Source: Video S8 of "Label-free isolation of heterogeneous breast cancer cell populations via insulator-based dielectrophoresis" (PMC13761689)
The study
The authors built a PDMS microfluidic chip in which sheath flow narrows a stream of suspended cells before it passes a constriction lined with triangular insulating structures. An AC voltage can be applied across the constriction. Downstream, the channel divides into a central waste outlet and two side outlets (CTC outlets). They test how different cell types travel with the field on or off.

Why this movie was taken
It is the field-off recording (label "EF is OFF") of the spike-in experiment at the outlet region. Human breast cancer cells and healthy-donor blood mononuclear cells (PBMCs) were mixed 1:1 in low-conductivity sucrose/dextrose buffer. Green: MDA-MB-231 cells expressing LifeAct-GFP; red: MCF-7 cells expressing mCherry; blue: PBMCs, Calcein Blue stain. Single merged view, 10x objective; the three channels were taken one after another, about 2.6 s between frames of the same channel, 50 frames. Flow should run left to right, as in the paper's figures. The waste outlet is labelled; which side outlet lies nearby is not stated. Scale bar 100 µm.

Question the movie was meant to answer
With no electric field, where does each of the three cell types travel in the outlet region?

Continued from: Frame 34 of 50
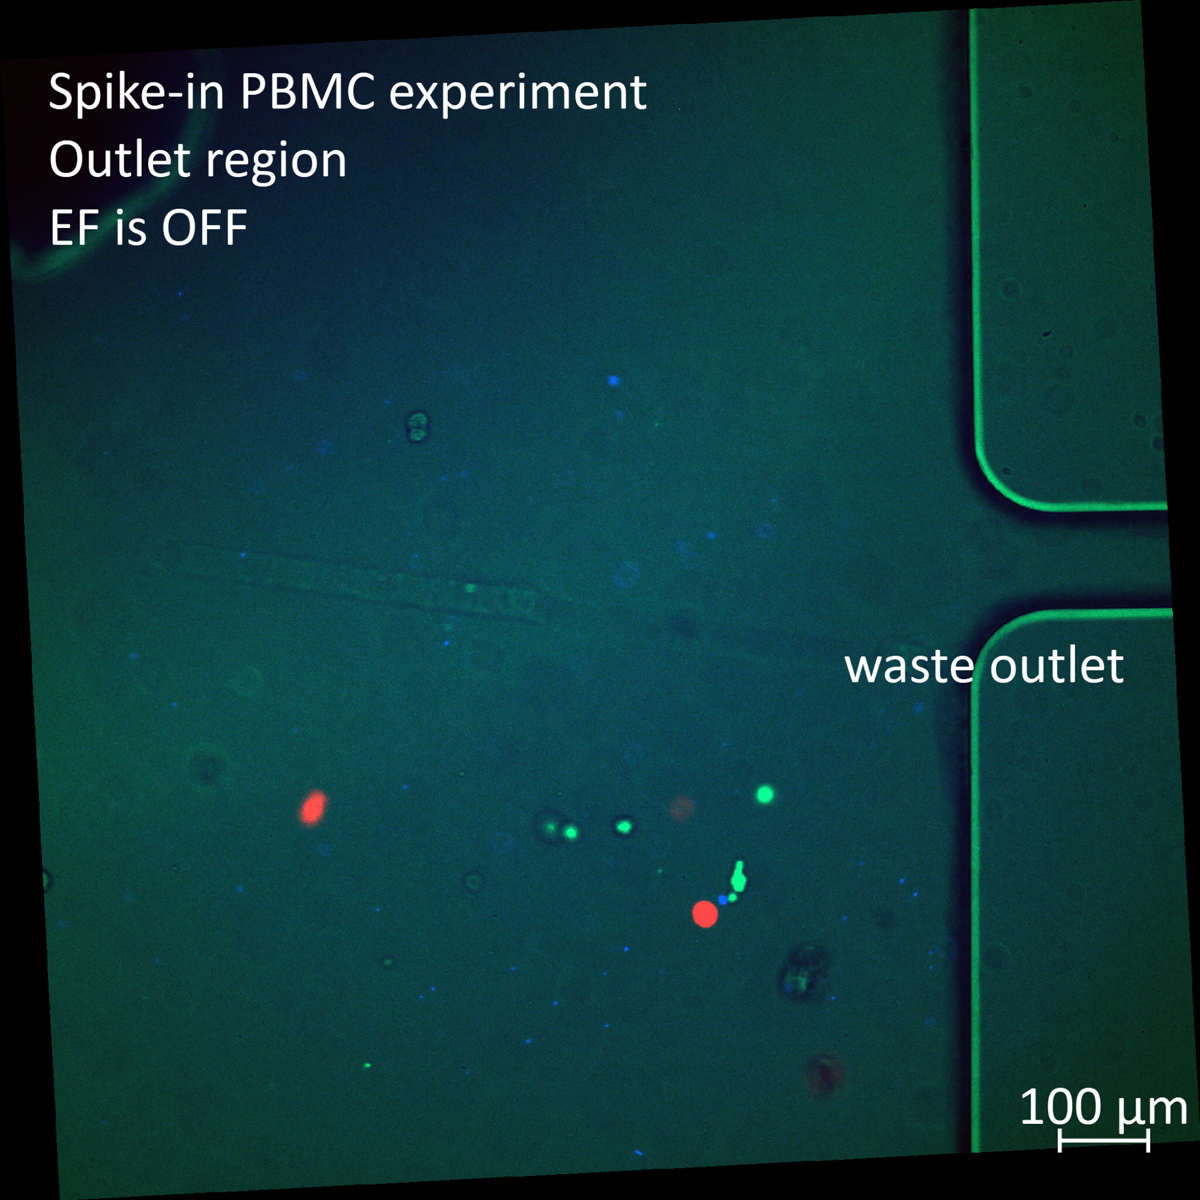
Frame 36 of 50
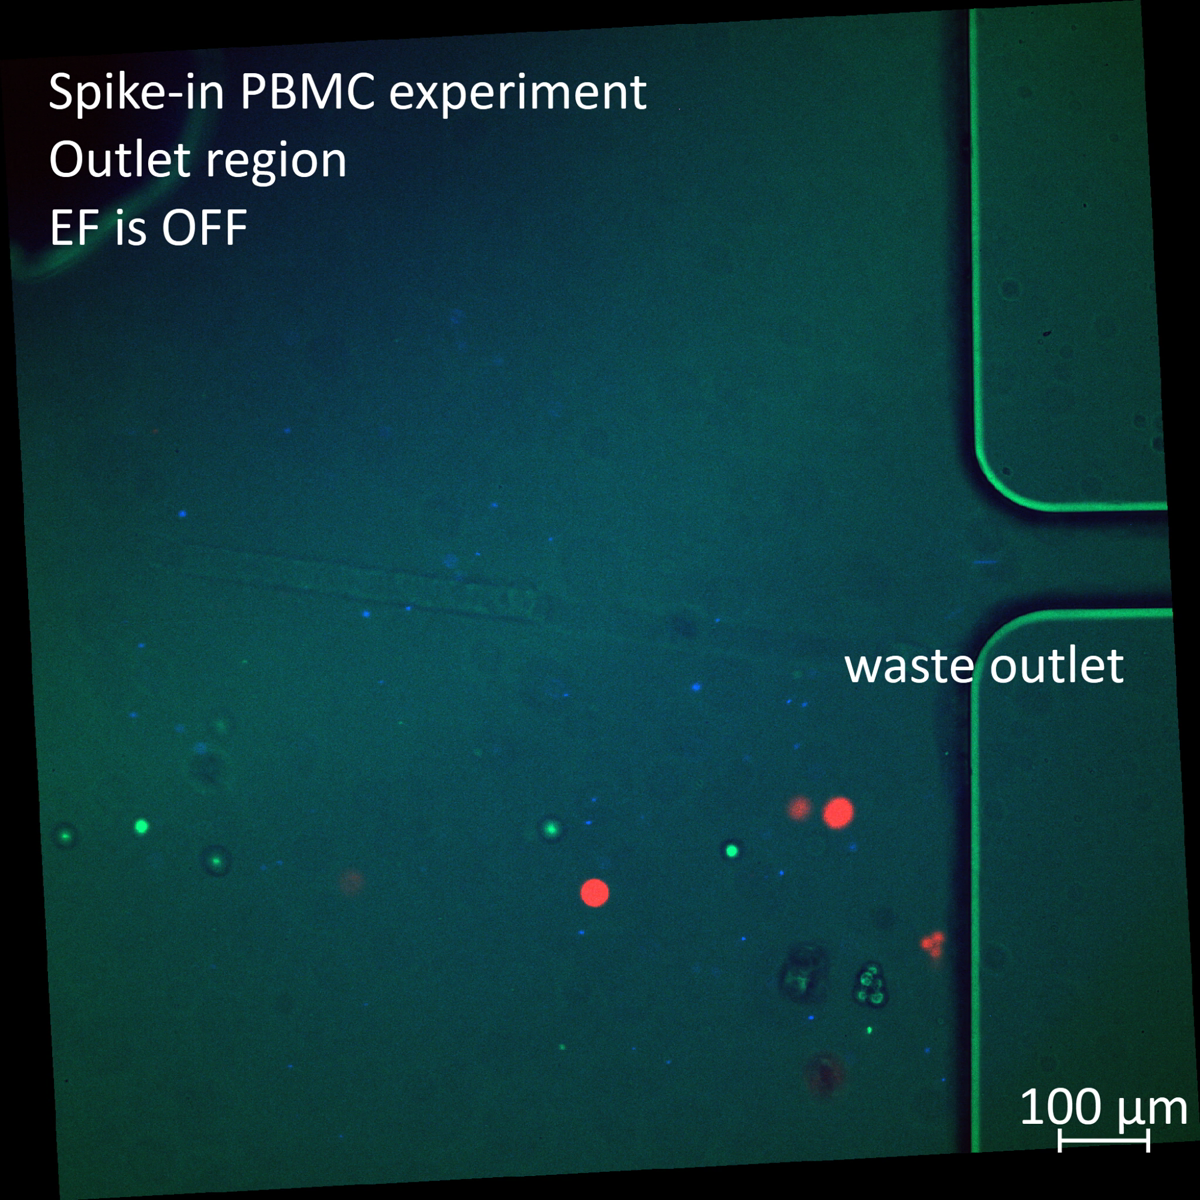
Flow is now carrying a PBMC into the waste outlet: a sharp Calcein-Blue dash, about 30 µm long and aligned with the channel, lies just inside the mouth near its axis. The earlier Calcein-Blue streak inside the channel ran along the wall, so PBMCs probably enter on more than one streamline, though other PBMC-like points remain scattered.

The carcinoma batch turned over twice. Nearly all GFP-channel cells came first, with several just outside the mouth and one dim MCF-7 cell near the axis. Now round MCF-7 cells and MDA-MB-231 candidates share the usual band again. A bright MCF-7 cell near the bend has no counterpart in the previous frame; if it entered since, it moved at least about 0.33 mm/s, so well-focused cells can travel fast.

Some carcinoma cells stray from the band: a three-lobed MCF-7 clump lies against the outlet wall, about 400 µm from the axis, with a dark-rimmed, multi-cell cluster about 80 µm behind. Sequential capture could show one moving aggregate twice, which would make the dark-rimmed cells MCF-7. In the field-on recording of this outlet, the nearest side outlet opens about 1.1 mm from the axis, so the clump is less than halfway there. Wall-hugging flow may still draw it into the waste, but a side outlet cannot be excluded.

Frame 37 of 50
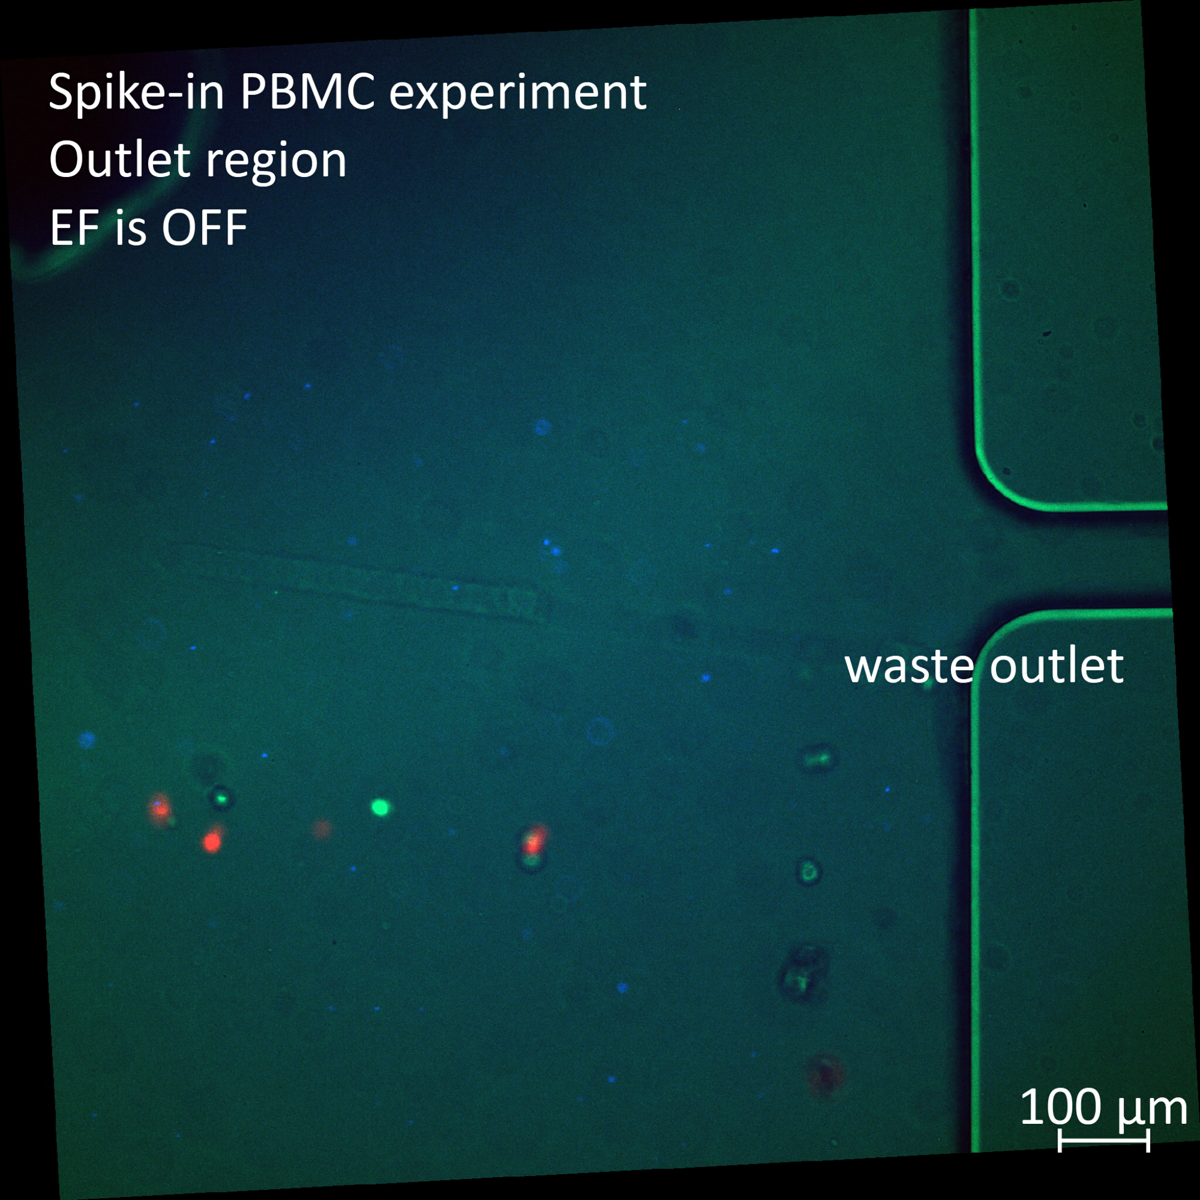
Flow has cleared the whole previous batch, including the three-lobed MCF-7 clump at the outlet wall and the multi-cell cluster behind it. Neither was stuck, though which outlet they took was not seen. New MCF-7 bodies now lie upstream in the same band as an intense MDA-MB-231 cell, again the shared path expected from drag without a field. Dark-rimmed GFP-channel cells, including a probable pair, are farther along, and no carcinoma cell is clearly inside the waste mouth.

Mid-band, an irregular MCF-7 body overlaps a two-lobed GFP-channel body. If channel captures were evenly spaced, a cell moving at 0.2 mm/s would shift about 170 µm between them, so this is unlikely to be one fast cell imaged twice. Chance overlap of different cells, or a slower doublet, remains possible.

The PBMC dash has gone from the mouth, as expected for a passing cell. PBMC-like points still straddle the axis, with a close pair almost on it and defocused cells on both sides.

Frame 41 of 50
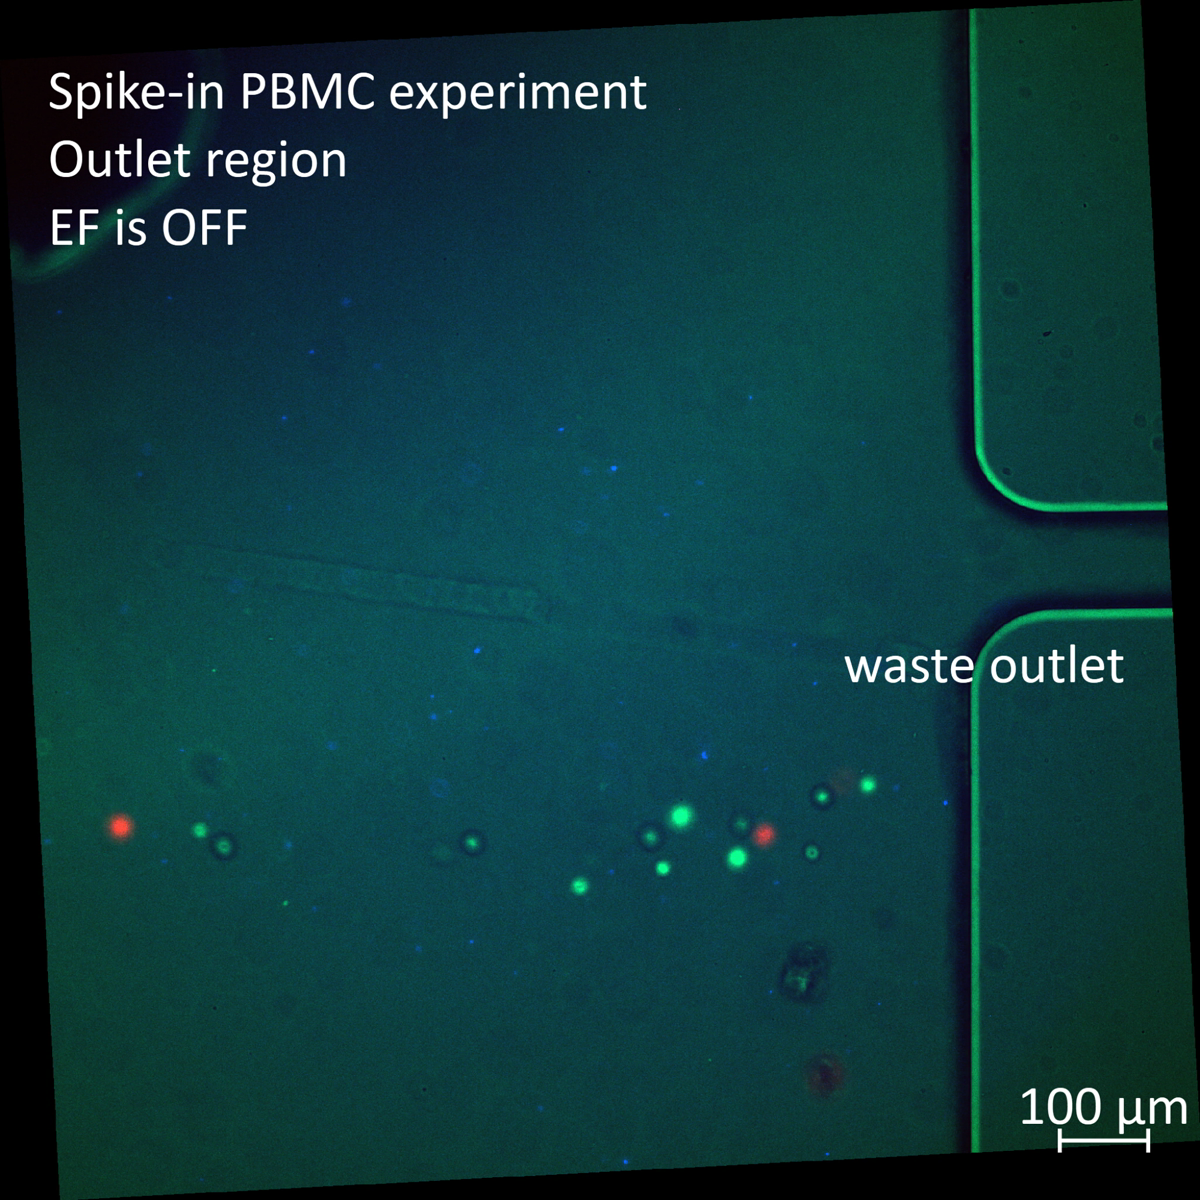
With the field off, flow has swapped a mixed stream for a dense batch rich in MDA-MB-231 cells, and both carcinoma lines keep to the shared path. Six or so intensely LifeAct-GFP-positive cells now lie mostly where the band bends toward the waste mouth, with a bright MCF-7 cell among them. No obvious carcinoma strays cross the axis, so focusing was tight here.

Speed fits the earlier bounds. After a frame with only one MCF-7 body, near the mouth, several appeared in the next, the leading one about 0.7 mm into the view. It must have entered since, so it moved at least about 0.26 mm/s, unless it had been too defocused to see. The newest bright MDA-MB-231 cells imply a similar minimum, as expected if drag carries both lines alike. These are minimum values, compatible with the 0.33-0.35 mm/s needed by the fastest MCF-7 cells so far. My slower matches near 0.15-0.2 mm/s may therefore have been mistaken pairings, though slow cells near the floor or ceiling remain possible.

PBMC-like points stay scattered on both sides, and no entry is clearly visible.

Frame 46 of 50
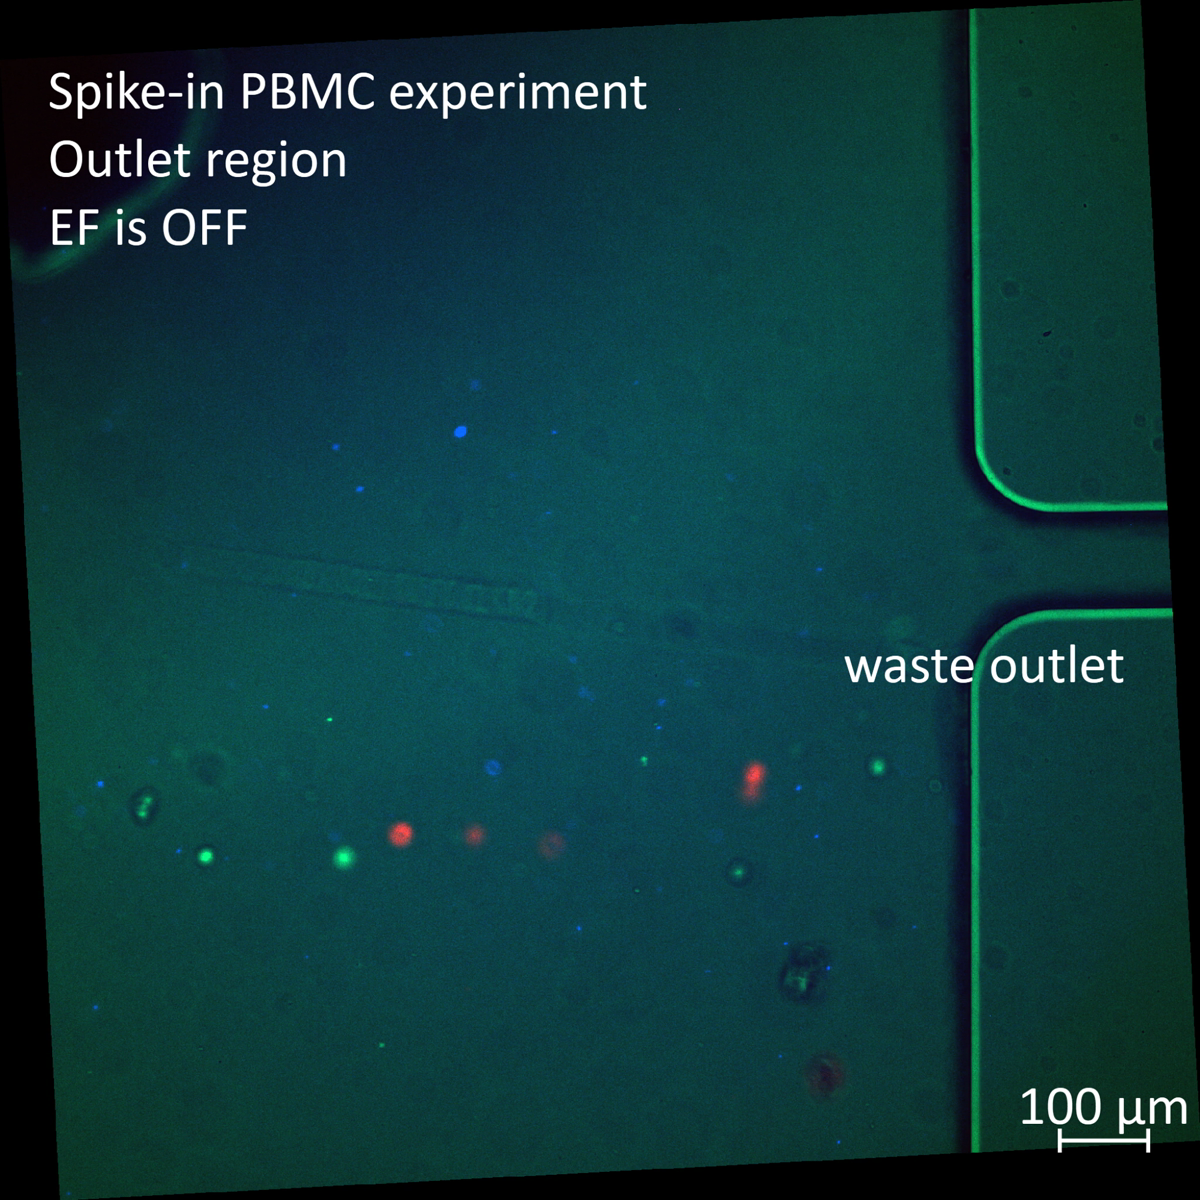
With no field applied, flow still carries most cells of both carcinoma lines along the shared path, but the tight focusing I described did not last. A dim MCF-7 body first appeared about 200 µm across the outlet axis, the only one in view. One frame later, a bright, compact MCF-7 cell lay roughly 550 µm out on the opposite side, near the outlet wall, while another MCF-7 body was at the edge of the waste mouth. To get there within 2.6 s of entering, that one moved at least 0.35 mm/s. The outer cell was gone by the next frame, so it was not stuck. It lay only about halfway to the side outlet, so whether it left there or was drawn back into the waste is unknown; an uneven sheath or unusual entry point probably put it there.

A tilted, dark-edged GFP-channel streak later lay inside the mouth, again suggesting entry, its line uncertain. Now three MCF-7 cells follow one lane, successively dimmer and more ring-like, probably at different depths, with an intense MDA-MB-231 cell just behind. A two-lobed MCF-7 body, probably a doublet, rides at the bend. PBMC-like points remain on both sides, one bright cell about 150 µm across the axis.

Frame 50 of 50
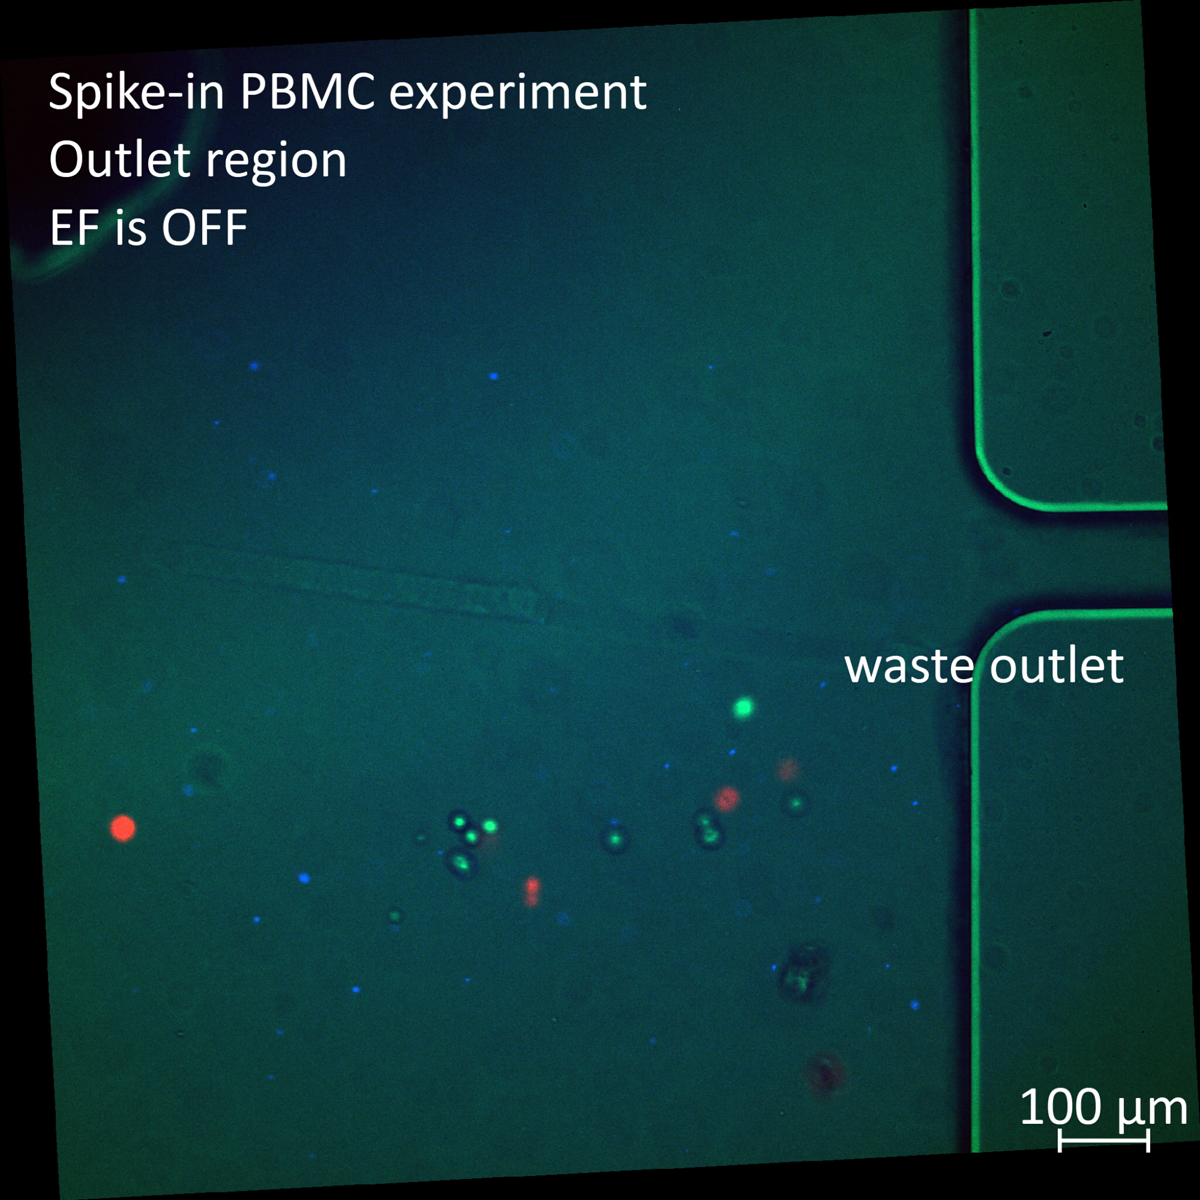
With the field off to the end, drag still brings both carcinoma lines along one converging path. Several bright MCF-7 bodies gathered at the bend, with one just outside the waste mouth midway; now an intense MDA-MB-231 cell leads there, followed by dim MCF-7 cells, dark-rimmed pairs, a close group of four or five GFP-channel bodies and a probable MCF-7 doublet. One bright MCF-7 cell is entering far upstream in the same lane.

A dark-rimmed GFP-channel pair briefly lay about 600 µm off the axis on the band's side, then was gone. With the earlier MCF-7 outlier, this suggests occasional leakage of either line out of the band, perhaps to a side outlet, though none was seen to leave there.

PBMC-like points remain on both sides, many outside the band. So flow alone probably sends most carcinoma cells to waste, as expected without dielectrophoresis: mCherry-positive bodies and bright GFP-channel streaks were both caught entering, on the same side as the band. PBMCs are less focused: at least two probably entered waste, but how the rest divide among the outlets is unresolved.

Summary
Living MDA-MB-231, MCF-7 and blood mononuclear cells (PBMCs) travelled through the chip in a sugar buffer. With no field, dielectrophoretic force was absent, so drag from the laminar flow probably set their paths. Nearly every free cell was replaced between frames (2.6 s); the fastest MCF-7 cells probably moved at least 0.33-0.36 mm/s (frames 8, 36 and 43), with slower matches uncertain. Throughout, both carcinoma lines arrived in uneven batches along one band about 0.3 mm off the outlet axis, which bent toward the waste mouth. Single cells and clumps shared it. Focusing was imperfect: stray cells lay on or across the axis at times between about 21 and 107 s (frames 9, 10, 19, 22, 24, 27, 34, 35 and 42), and a few lay 400-600 µm away on the band's side late in the movie (36, 43 and 47). MCF-7 signal was inside the waste channel at 18 s (frame 8) and at its mouth at 73 s (29); bright GFP streaks, probably MDA-MB-231 cells, were inside at 62 and 70 s (25 and 28), and PBMC streaks at 68 and 91 s (27 and 36). Small Calcein-Blue points stayed widely scattered. One clump and an mCherry body beside it remained stuck throughout.

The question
Mostly answered for the carcinoma cells. Without the field, MDA-MB-231 and MCF-7 cells share a path converging on the waste outlet, and entries were caught for both: MCF-7 (8, 29, and one at the lip in 32) and probable MDA-MB-231 (25 and 28). Further GFP-channel streaks (5, 7, 20, 32 and 45) are of uncertain line. So most probably leave by the waste. The paper's field-on recording of the same outlet supports this: there, carcinoma cells ride about 0.8-0.9 mm from the axis, toward a side outlet opening about 1.1 mm out. Outliers here (36, 43 and 47) lie about halfway to it, and no side exit was seen. PBMCs lie on both sides of the axis, about a quarter on the side away from the carcinoma band; at least two probably entered waste, and the others' destinations are unresolved. Sequential capture, slow sampling and unseen side outlets prevent counting cells per outlet.

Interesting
1. Calcein-Blue points spread far wider than carcinoma cells: about 750 µm against 130 µm where they come into view. Drag alone should not separate co-injected cells, and diffusion is too slow. Larger Calcein-Blue bodies, about the size of whole cells, spread as widely, so fragments alone do not explain it. In the paper's field-off recording upstream, PBMCs leave the constriction in nearly the same stream as the carcinoma cells, which argues against many arriving in the sheath. Different depths after settling remain possible. The spread is clear; its cause is a guess. CD45 and nuclear staining, depth-resolved imaging between constriction and outlet, and a carcinoma-free control would test it.

2. Pairs and clumps recur (frames 15, 28, 34 and 50). E-cadherin may hold MCF-7 cells together, which express it highly [PMC2217560], while MDA-MB-231 groups would need other adhesion or incomplete dissociation. Clumping is likely; mixed aggregates are unproven, although one MCF-7 body carried Calcein-Blue signal (frame 21). Simultaneous multicolour imaging and EDTA or E-cadherin-blocking treatment would help, since clumps could alter dielectrophoretic sorting.

3. GFP-channel cells range from intense to dim and dark-rimmed; MCF-7 cells also vary. The dim, dark-rimmed bodies carry about a tenth of the net GFP signal of intense cells, so refraction probably makes most of their contrast and many may not be MDA-MB-231 cells. Low expression, depth or loss of viability could contribute. Flow cytometry, a viability dye and stopped-flow z-stacks would separate these.

